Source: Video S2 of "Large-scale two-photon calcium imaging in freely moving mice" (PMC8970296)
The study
The authors build a head-mounted two-photon miniscope (MINI2P) with a thin, flexible cable and a fast focusing lens (μTlens), and test it in several brain areas of unrestrained mice.

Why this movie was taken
To try imaging at several depths in visual cortex while a mouse moves freely. Excitatory neurons express the calcium sensor GCaMP6s (brighter when calcium rises). Part I: four grey panels, one per plane, labelled -80, -120, -160 and -200 µm, scanned in turn (40 Hz frames, 10 Hz stacks; field about 420 × 420 µm). Bottom right: camera view of the mouse from the top of the box, recorded simultaneously; clock in seconds. Part II: 3D imaging, 20 planes at 2 volumes per second, 420 × 420 × 160 µm, interpolated to 96 planes in depth; a volume is drawn in red in a gridded box. The red is presumably a display colour; the other Part II panels are not described in the caption. Both parts play at 5× speed with a 5-frame running average.

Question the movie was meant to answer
What calcium activity can be seen at different depths of visual cortex while the mouse moves, and how do the planes compare?

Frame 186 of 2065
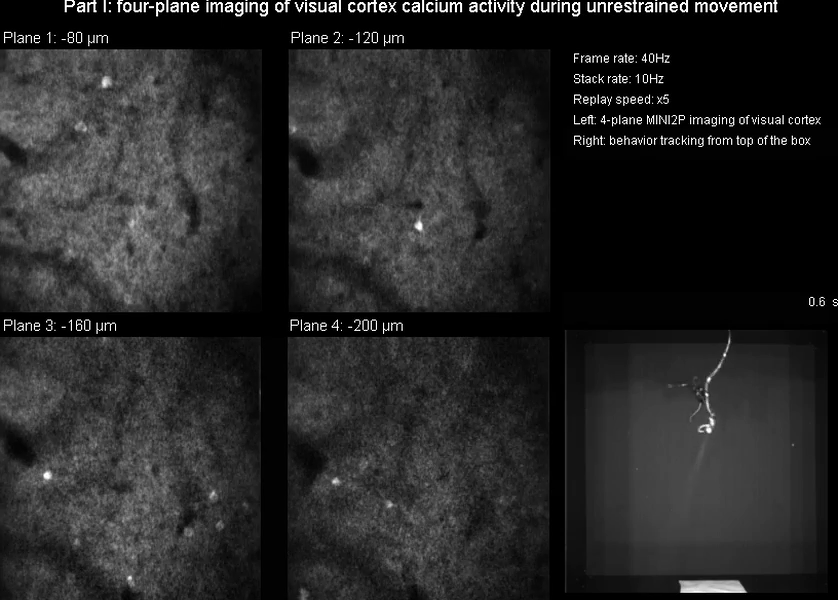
These panels sample the upper visual cortex of an awake mouse, where excitatory neurons carry GCaMP6s. When such a neuron fires, calcium enters through voltage-gated channels and the sensor brightens, then fades over about a second or more, so it reports recent bursts rather than single spikes. In mouse cortex generally, -80 µm lies in or near the base of layer 1, rich in dendrites and axons, while -120 to -200 µm falls in layer 2/3, where pyramidal cell bodies are packed. These cells combine visual input with signals about movement and arousal, and the experiment asks what activity each depth shows while the animal moves freely.

At 0.6 s the mouse is in the upper half of the box, and activity looks sparse: only one or a few cell bodies stand out per plane, against many presumably quiet ones. Some at -160 µm look ring-like, as expected when the sensor stays out of the nucleus. A single frame cannot separate firing cells from persistently bright ones. The diffuse glow, strongest at -80 µm, is probably neuropil; its dimming with depth may partly reflect light scattering. Unlabelled blood vessels appear dark, and one recurs at the same edge in all four planes, probably diving through the cortex.

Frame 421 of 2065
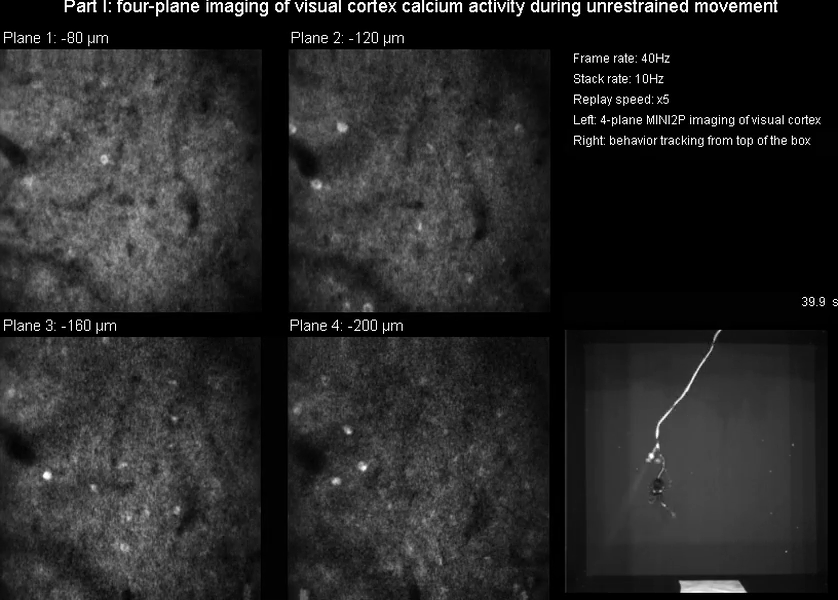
Individual neurons switch in and out of activity over these 39 seconds, and each depth recruits a changing subset instead of the whole population firing together. The vessels hold their positions, so most of this is probably calcium rising and falling in cells, not tissue sliding out of focus. At -120 µm, the brightest cell at 0.6 s is quiet by 7 s and active again at 25-28 s. The two shallower planes are nearly silent at 7 and 14 s, while several cells below are bright. One cell beside the large vessel at -160 µm is bright in most samples but falls nearly to background near 16, 25 and 35 s, so it is often active, not simply overfilled with sensor. A cell of similar size at the same spot at -200 µm follows it almost exactly, so both planes probably catch one soma.

Ring-like cell bodies at -80 µm show that this plane reaches upper layer 2, not just layer 1. The diffuse glow of all four planes also swings together: it is low at 5-9 and 20-25 s, then rises by about a fifth by 28-29 s as more cells light up. The mouse turns in place until about 33 s and only then moves toward mid-box, so this rise came before travel and locomotion cannot have caused it; arousal or visual input could.

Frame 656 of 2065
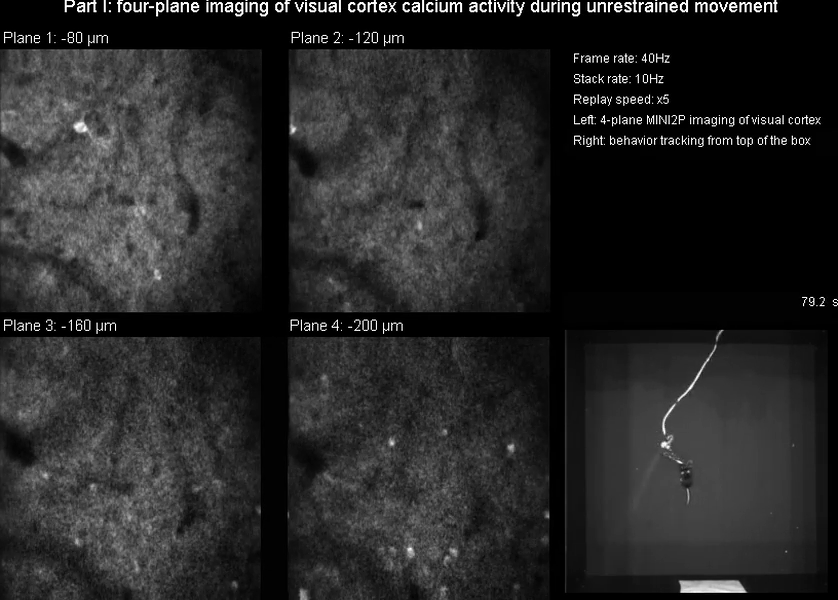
Sparse activity keeps passing from one group of neurons to another as the mouse runs to one side wall, crosses back to the opposite side, and shuttles between a lower corner and mid-box. The vessels stay in register despite this travel, strengthening the reading that cells are changing calcium rather than shifting out of focus. One -80 µm neuron is bright until 49 s, nearly quiet from 52 to 69 s apart from a weak rise near 56 s, then bright again at 70-74 and 79-82 s, so it fired in separate episodes.

At 52.6 and 59.2 s a bright cell at -120 µm has a fainter signal directly above it at -80 µm, possibly its apical dendrite or out-of-focus light.

By 79.2 s the most bright cells are at -200 µm and -120 µm is almost silent, while the often-active cell beside the vessel at -160 µm is in a dip lasting a few seconds. The -80 µm plane still has strong cells then, but usually fewer than the two deeper planes. The mouse is near its 39.9 s position but different cells are active; gaze, heading and arousal could all contribute.

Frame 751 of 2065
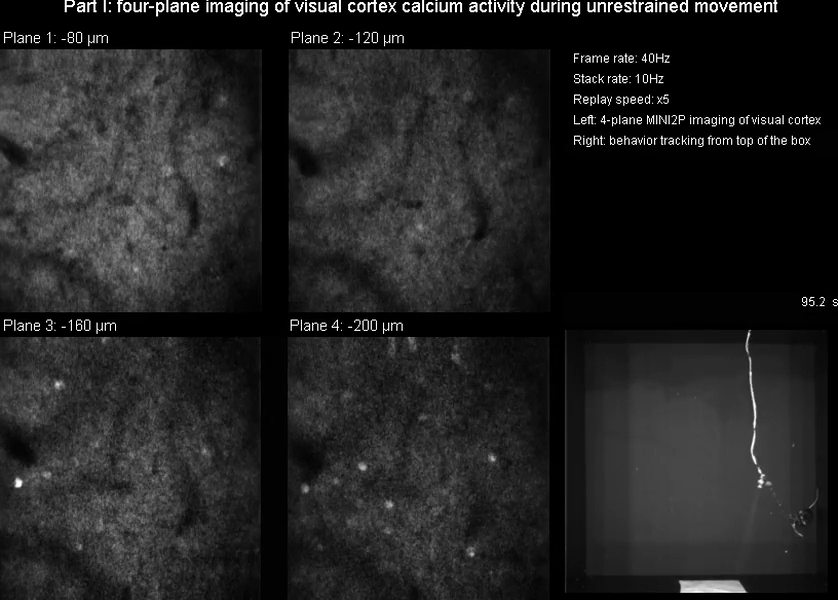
Neighbouring neurons keep firing on their own schedules as the mouse goes from mid-box to the far corner, stays near it until about 88 s, then travels along the side wall. At -80 µm one cell is bright at 81-83 s, dim at 84 s, bright again at 85 s and from 88 to 93 s, and faint by 95.2 s, so it fired in at least three episodes. Vessel outlines match their usual pattern least well at 84.6-86.6 s, however, so a small focus shift may explain part of that exchange of cells.

At -160 µm a cell beside the large vessel is bright at 80-83 s and again from 89 to 94 s. Its neighbour closer to the vessel is silent during the first episode, joins from 88 s and is still strong at 95.2 s. Two adjacent cells can therefore overlap in one burst without sharing the other.

At 90-91 s the diffuse glow rises by about a fifth in all four planes within 0.7 s and many cells are bright together, then it sinks again by 95 s. The -200 µm plane has several bright cells in every sample, while -120 µm swings from several at 84.6 s to almost none at 95.2 s. Expression, contrast and cell density could contribute to this difference, as well as firing.

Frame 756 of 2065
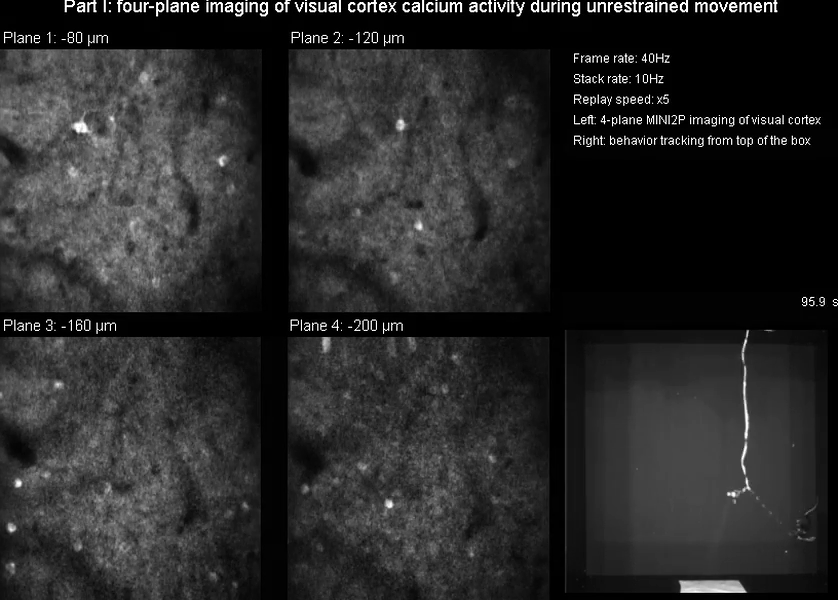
Within 0.7 s, several neurons at different depths light up together while others fade, and the diffuse glow rises by about a quarter in all four planes at once. The gain is nearly equal at every depth with the vessels still in register, which fits a shared swing in neuropil and weakly active cells, though a change in laser power would look similar. A rise almost as large came five seconds earlier, so such swings recur.

At -80 µm an irregular cell body, quiet at 95.2 s, is again the brightest object and shows a thin process, so calcium has probably risen in its soma and a proximal dendrite. It has fired in several earlier episodes. GCaMP6s can rise this quickly during a burst.

A cell at -120 µm brightens too, and a small bright spot lies almost directly above it at -80 µm. This could be its apical dendrite, as suggested at 52.6 s, or light from the same cell reaching the plane above. More cells also appear near the edge at -160 µm, while at -200 µm one cell brightens and several neighbours dim.

The mouse remains near the side wall, so large displacement is not needed. The fine shadows at -80 µm have changed slightly, so a small axial shift may exaggerate the turnover.

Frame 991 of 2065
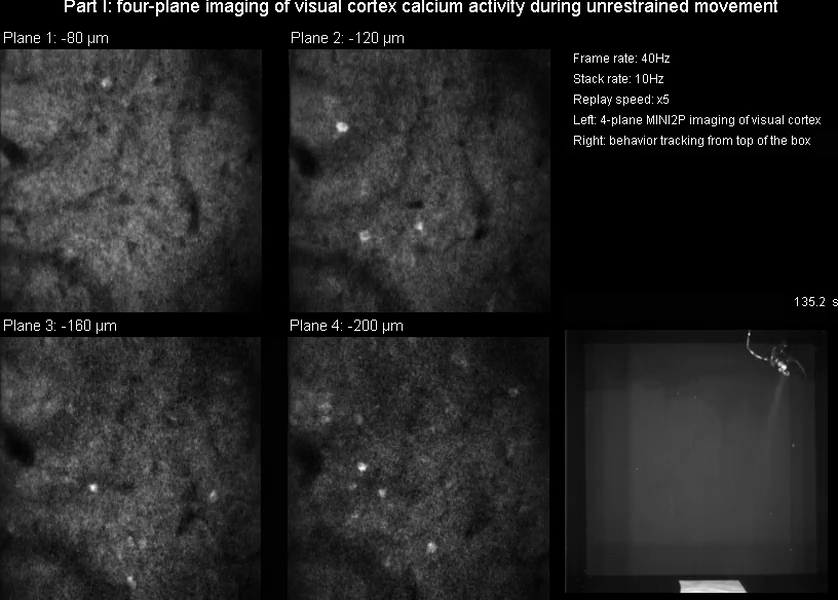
The burst at 95.9 s dissolves within about three seconds: its bright -80 µm cell goes dark, few cells stay active at any depth, and the glow of all four planes sinks together to its lowest level so far at 98.6 s, about four-fifths of its average. Activity then passes through different neurons at different depths.

One -120 µm cell stays bright from 98 to 111 s with a dip near 104.6 s. The spot above it at -80 µm brightens, fades and returns with it, including a brief low at 108.6 s. The spot is about as wide as a soma, and the cell below is at the display limit, which hides its own smaller changes. Light from the same cell, or a plane-to-plane overlap, therefore fits at least as well as a dendrite with its own calcium. The cell fades by 114 s, fires again at 116 s and returns near 131 and 135 s.

The shallow planes are nearly silent at 115.2 s as the mouse crosses the box, but within about 1.5 s two -120 µm cells are among the brightest in view. The broadest recruitment comes at 128-130 s: the glow jumps by about an eighth in all planes within 0.7 s and many cells light up at every depth, just after the mouse reaches an upper corner. By 135.2 s, still near that corner, mostly deeper cells are bright, so location alone does not predict recruitment.

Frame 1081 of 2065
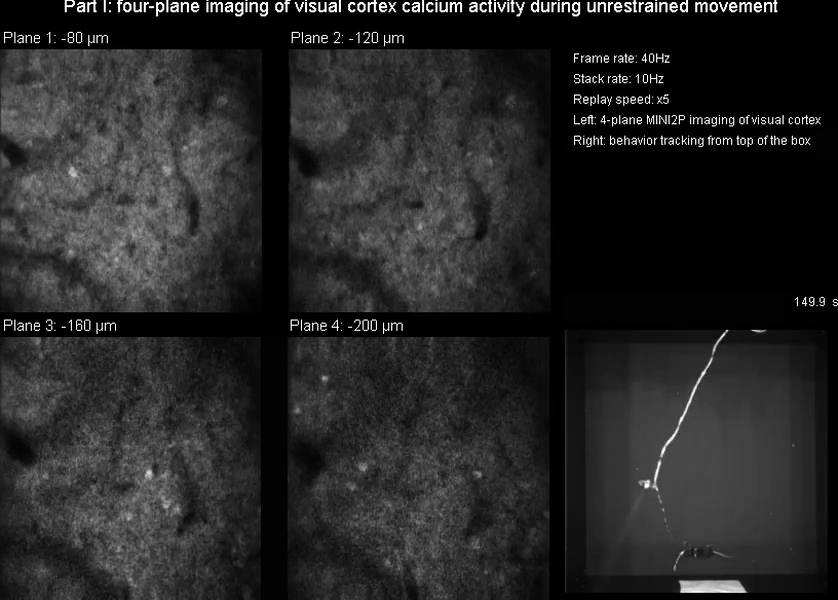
Recurrent firing is now clear: particular neurons return to activity within seconds, each on its own timetable. A -80 µm cell is bright at 137.2, 142.6 and 149.9 s and dark in the samples between, while a -120 µm cell is bright at 135.2-137.2 and 142.6-144.6 s. A -200 µm neuron near the large vessel flares again at 144.6 s after going dark, then fades over about five seconds, probably as firing declines and calcium is cleared, with the sensor's slow decay added.

At 139.9 s a thin process lights up beside a small vessel at -80 µm, probably a dendrite or axon. The -80 µm vessel shadows also change then, so a brief focus shift may explain some of that exchange.

At 142.6 s the shallow planes are active while -160 µm is nearly silent; by 149.9 s, -120 µm is quiet and a small cluster is bright at -160 µm. The mouse appears to stay near a lower corner from 142.6 to 147.2 s, while activity spreads and then collapses, so location alone does not set recruitment.

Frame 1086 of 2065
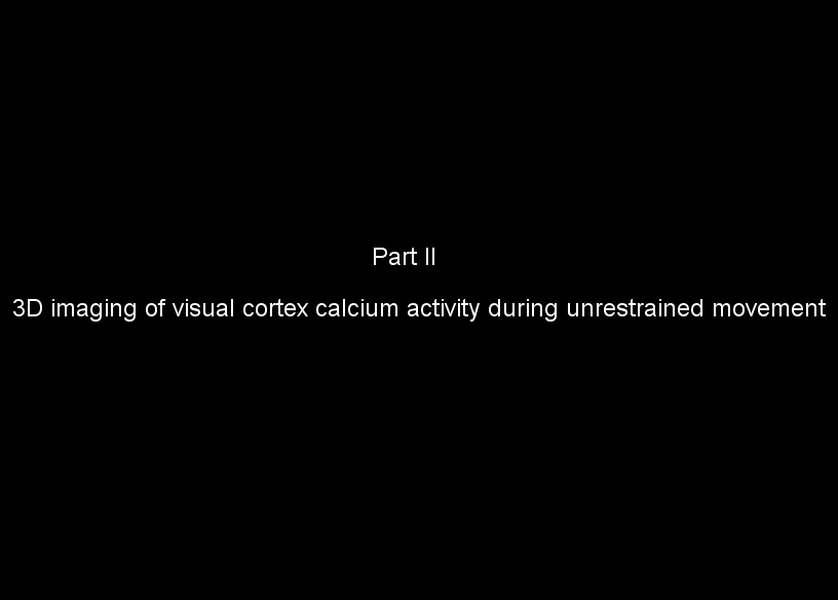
No neuron is visible now: a title card ends the four-plane recording, so the loss of signal says nothing about the cortex. At 149.9 s, the last time shown, each plane still held only a few bright cells, and nothing suggested the whole population was falling silent.

Part I leaves a picture of sparse, shifting recruitment, with more active cells in the two deeper planes on average but no plane leading at every moment. Its planes lay 40 µm apart, yet they were not fully separate: more than half of the repeatedly active cells had a soma-sized signal at the same place in the next plane that rose and fell with it, while few had one two planes away. Pyramidal cell bodies are typically 10-15 µm across, so the focus is probably long in depth, or the lens had not fully settled between planes, and some cells were counted twice. A soma seen this way could not be told from its dendrite. Twenty planes over 160 µm lie about 8 µm apart, which should show each cell's extent in depth, though a long focus would still blur soma and dendrite together.

The cost is time: at two volumes per second, GCaMP6s's slow decay should still be caught, but rapid onsets will blur, more so if the five-frame average spans about 2.5 s of volumes.

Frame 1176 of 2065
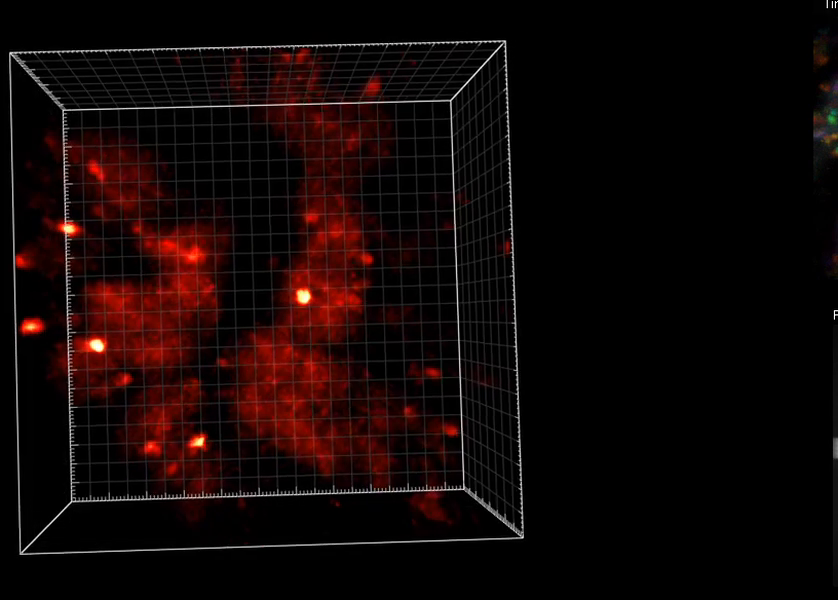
Excitatory neurons in a continuous block of visual cortex are now visible, and activity again looks sparse: about five compact bodies far outshine a dim background. They are roughly the size of a cell body, so they are probably somata with high calcium, though one moment cannot separate recent firing from persistently high sensor levels. A few near one side project outside the smaller, presumably far face of the box, so they must lie nearer the viewer; the bright cells are not all in one layer.

The patchy glow probably sums neuropil and many quiet or weakly active cells through depth. A broad dark lane with side branches divides it, probably where unlabelled vessels exclude GCaMP6s and shade the tissue below, although a display threshold and uneven illumination could widen these gaps.

No process yet links a soma to a dendrite, so the suspected pairs remain untested. The mouse is not yet in view, so this activity cannot be tied to behaviour.

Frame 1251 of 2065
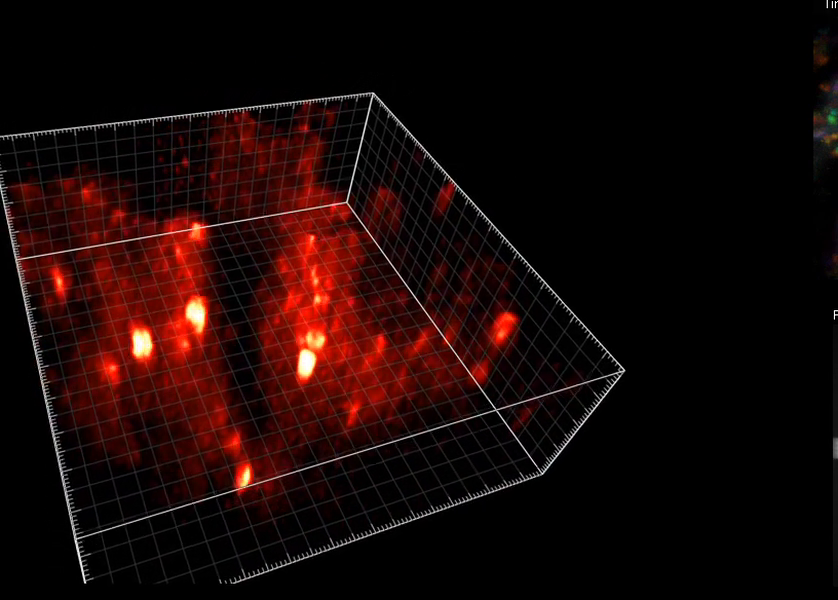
Sparse neurons on both sides of the large dark lane keep taking turns in this volume, as in the single planes. A cell beside the lane is bright at first, fades, brightens again and then fades as a neighbour deeper in the same bank flares with it in the second episode; the neighbour had also lit up just before the dip, so the two may share input. Across the lane, a persistently bright cell is joined by a close companion, then both dim. A brief lull follows, and about 2 s later, if playback is still 5×, several somata on both banks are bright together, probably from overlapping bursts.

The view tilts throughout, so matching cells is uncertain, but the lane persists, supporting a vessel or its shadow rather than a passing gap in activity.

Tilted, the somata look stretched along depth, probably because two-photon resolution is poorer axially. The bright column on one bank could therefore be stacked cells or a dendrite, leaving soma-dendrite pairs unresolved.

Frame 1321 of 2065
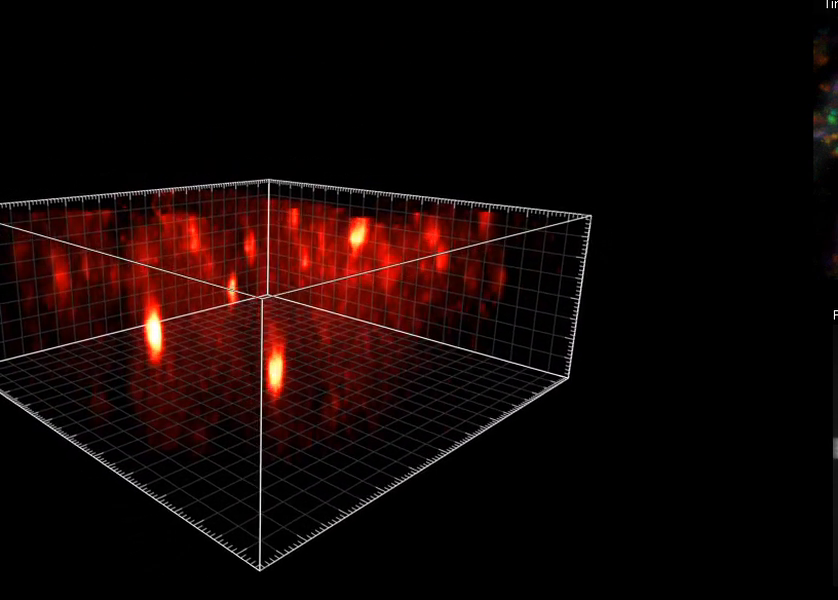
Neurons at several positions in the block continue staggered episodes of activity over about 12 s, if playback is still 5×. One soma near the dark lane is bright, fades almost completely, recovers and dims again. A cell in the far corner follows a similar course, but another near the upper boundary at the far side does the opposite, peaking while the lane soma is nearly gone and dimming as it returns. During the same dip, a tight group of several somata on the opposite bank lights up together for about 2 s, probably from shared local input. The brightest cell nearer the viewer only wavers, so the dip is not a block-wide loss of signal. Another near-side soma brightens in the last 2 s and is among the strongest by the end, probably reflecting a fresh burst, although the turning view makes its earlier identity uncertain.

Seen almost side-on, active cells span perhaps 30-45 µm along depth, more than a typical 10-15 µm pyramidal soma. They stretch in the same direction, which favours axial blur, as the overlap between planes in Part I also suggests; apical dendrites run that way too and could contribute. Several bodies end flat at the volume's upper boundary, so any continuation is cut off. No branching process is resolved, and the suspected soma-dendrite pairs remain untested.

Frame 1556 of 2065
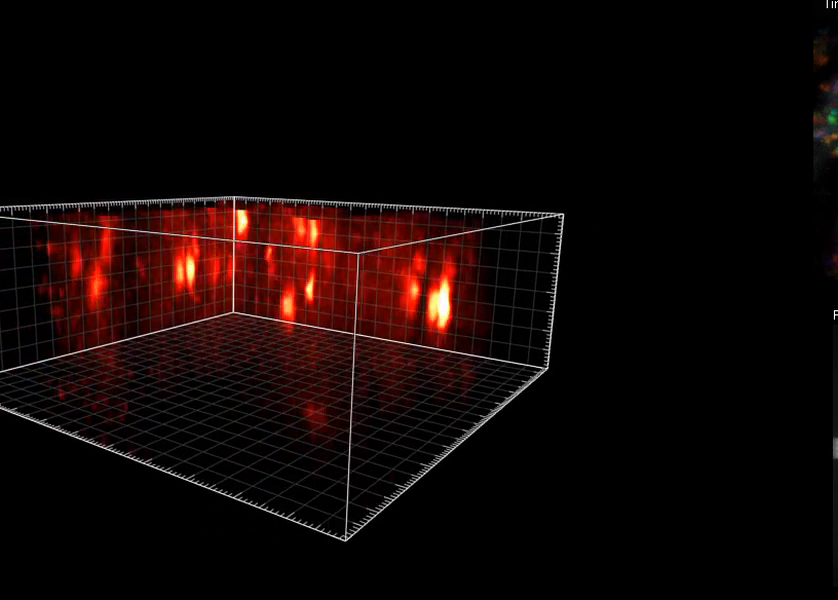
Activity across the block swells, collapses and returns over roughly 39 s, if playback is still 5×, so the independent episodes seen earlier also ride on shared swings. Two strong near-side cells fade while others, nearer the upper boundary, stay bright; then many somata at several depths light up together. Later, within about 0.7 s, most cells vanish and the diffuse glow falls by about a fifth, leaving two bright cells that themselves dim. The lull lasts about 4 s and ends as sharply, with glow and many cells back within about 0.7 s, including close pairs soon after.

Shared input or arousal could cause such swings, since cortical population activity is known to vary with brain state. The view turns only slowly across both edges of the lull, so rotation cannot explain it. Such an abrupt loss and return of cells and glow together, however, is also what a focus shift or a dip in laser power would give; the two surviving cells argue only against complete signal loss.

During the lull, one of these cells is joined by a fainter signal near the upper boundary, straight above it along the depth axis. As the cell dims this remains as a separate spot, so a second cell is as likely as an apical dendrite.

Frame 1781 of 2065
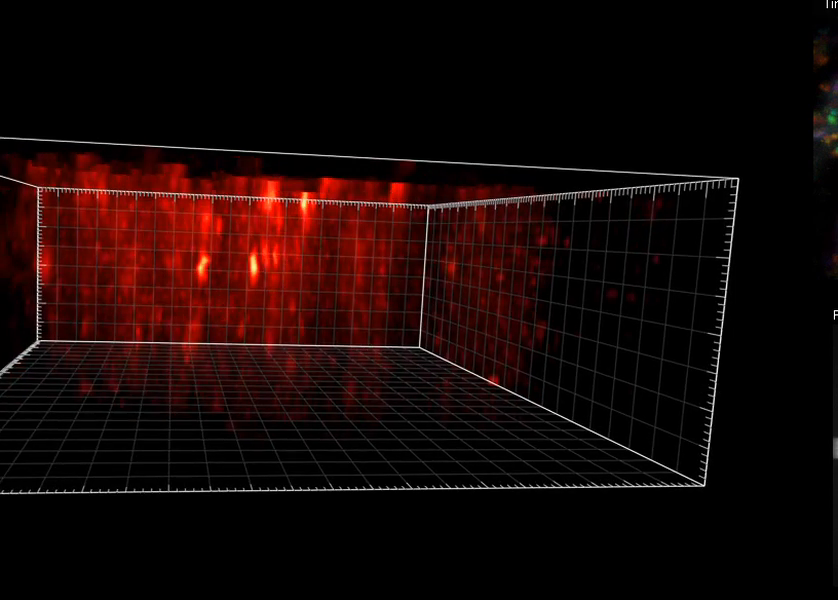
The cortex passes through three waves of wider recruitment, each followed by a thinner spell, over about 37 s if playback is still 5×. The first, about 8 s in, is a cluster of neurons near the upper boundary with scattered deeper cells, and it thins to scattered cells. Then three somata at different heights outshine everything, one with a small companion, and within 3 s many cells at several depths join them; about 3 s later the lowest is dimmer and the wave fades. About 11 s after its peak many cells are bright again, both near the upper boundary and at mid-depth, yet by the end only a few small bodies stand out. Shared input or arousal could pace these waves, but three are too few to call a rhythm.

Unlike the earlier lull, the diffuse glow stays strong while the somata fade. Losing focus should weaken both, so many cells probably ended their bursts while neuropil and weakly active neurons kept signalling; the changed view, summing more tissue, could also raise the glow.

Faint streaks now run along depth through much of the block. Bundled apical dendrites could contribute, but axial blur and vessel shadows would look similar, so no soma-dendrite pair is established.

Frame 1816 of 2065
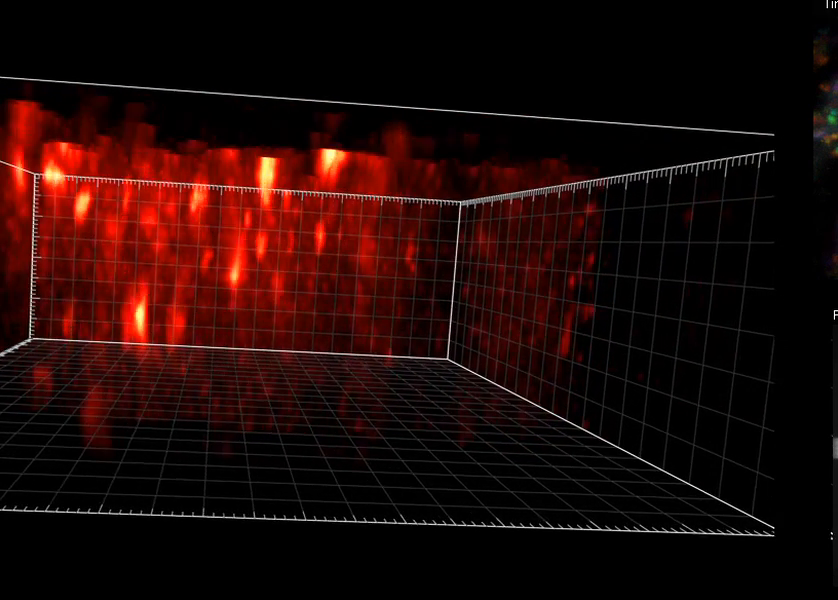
A quiet spell gives way to shared recruitment across the depth of the block, then to a rapid hand-over between neurons, all in about 6 s if playback is still 5×. A neuron at the upper boundary flares first, within about 1 s, while two mid-depth somata stay bright. By 3-4 s an adjacent pair near that boundary and two somata near the bottom have joined, while one of the mid-depth cells has dimmed. These staggered onsets suggest overlapping bursts, perhaps driven by common input or arousal.

In the last second the pair and several others fade, while a different deep soma and one at mid-depth brighten. The box barely turns then, and the first flaring neuron dims but keeps its place, so rotation alone cannot explain the exchange. Fading this abrupt is faster than expected from GCaMP6s decay plus the running average, so a small tissue shift or uneven playback may exaggerate it.

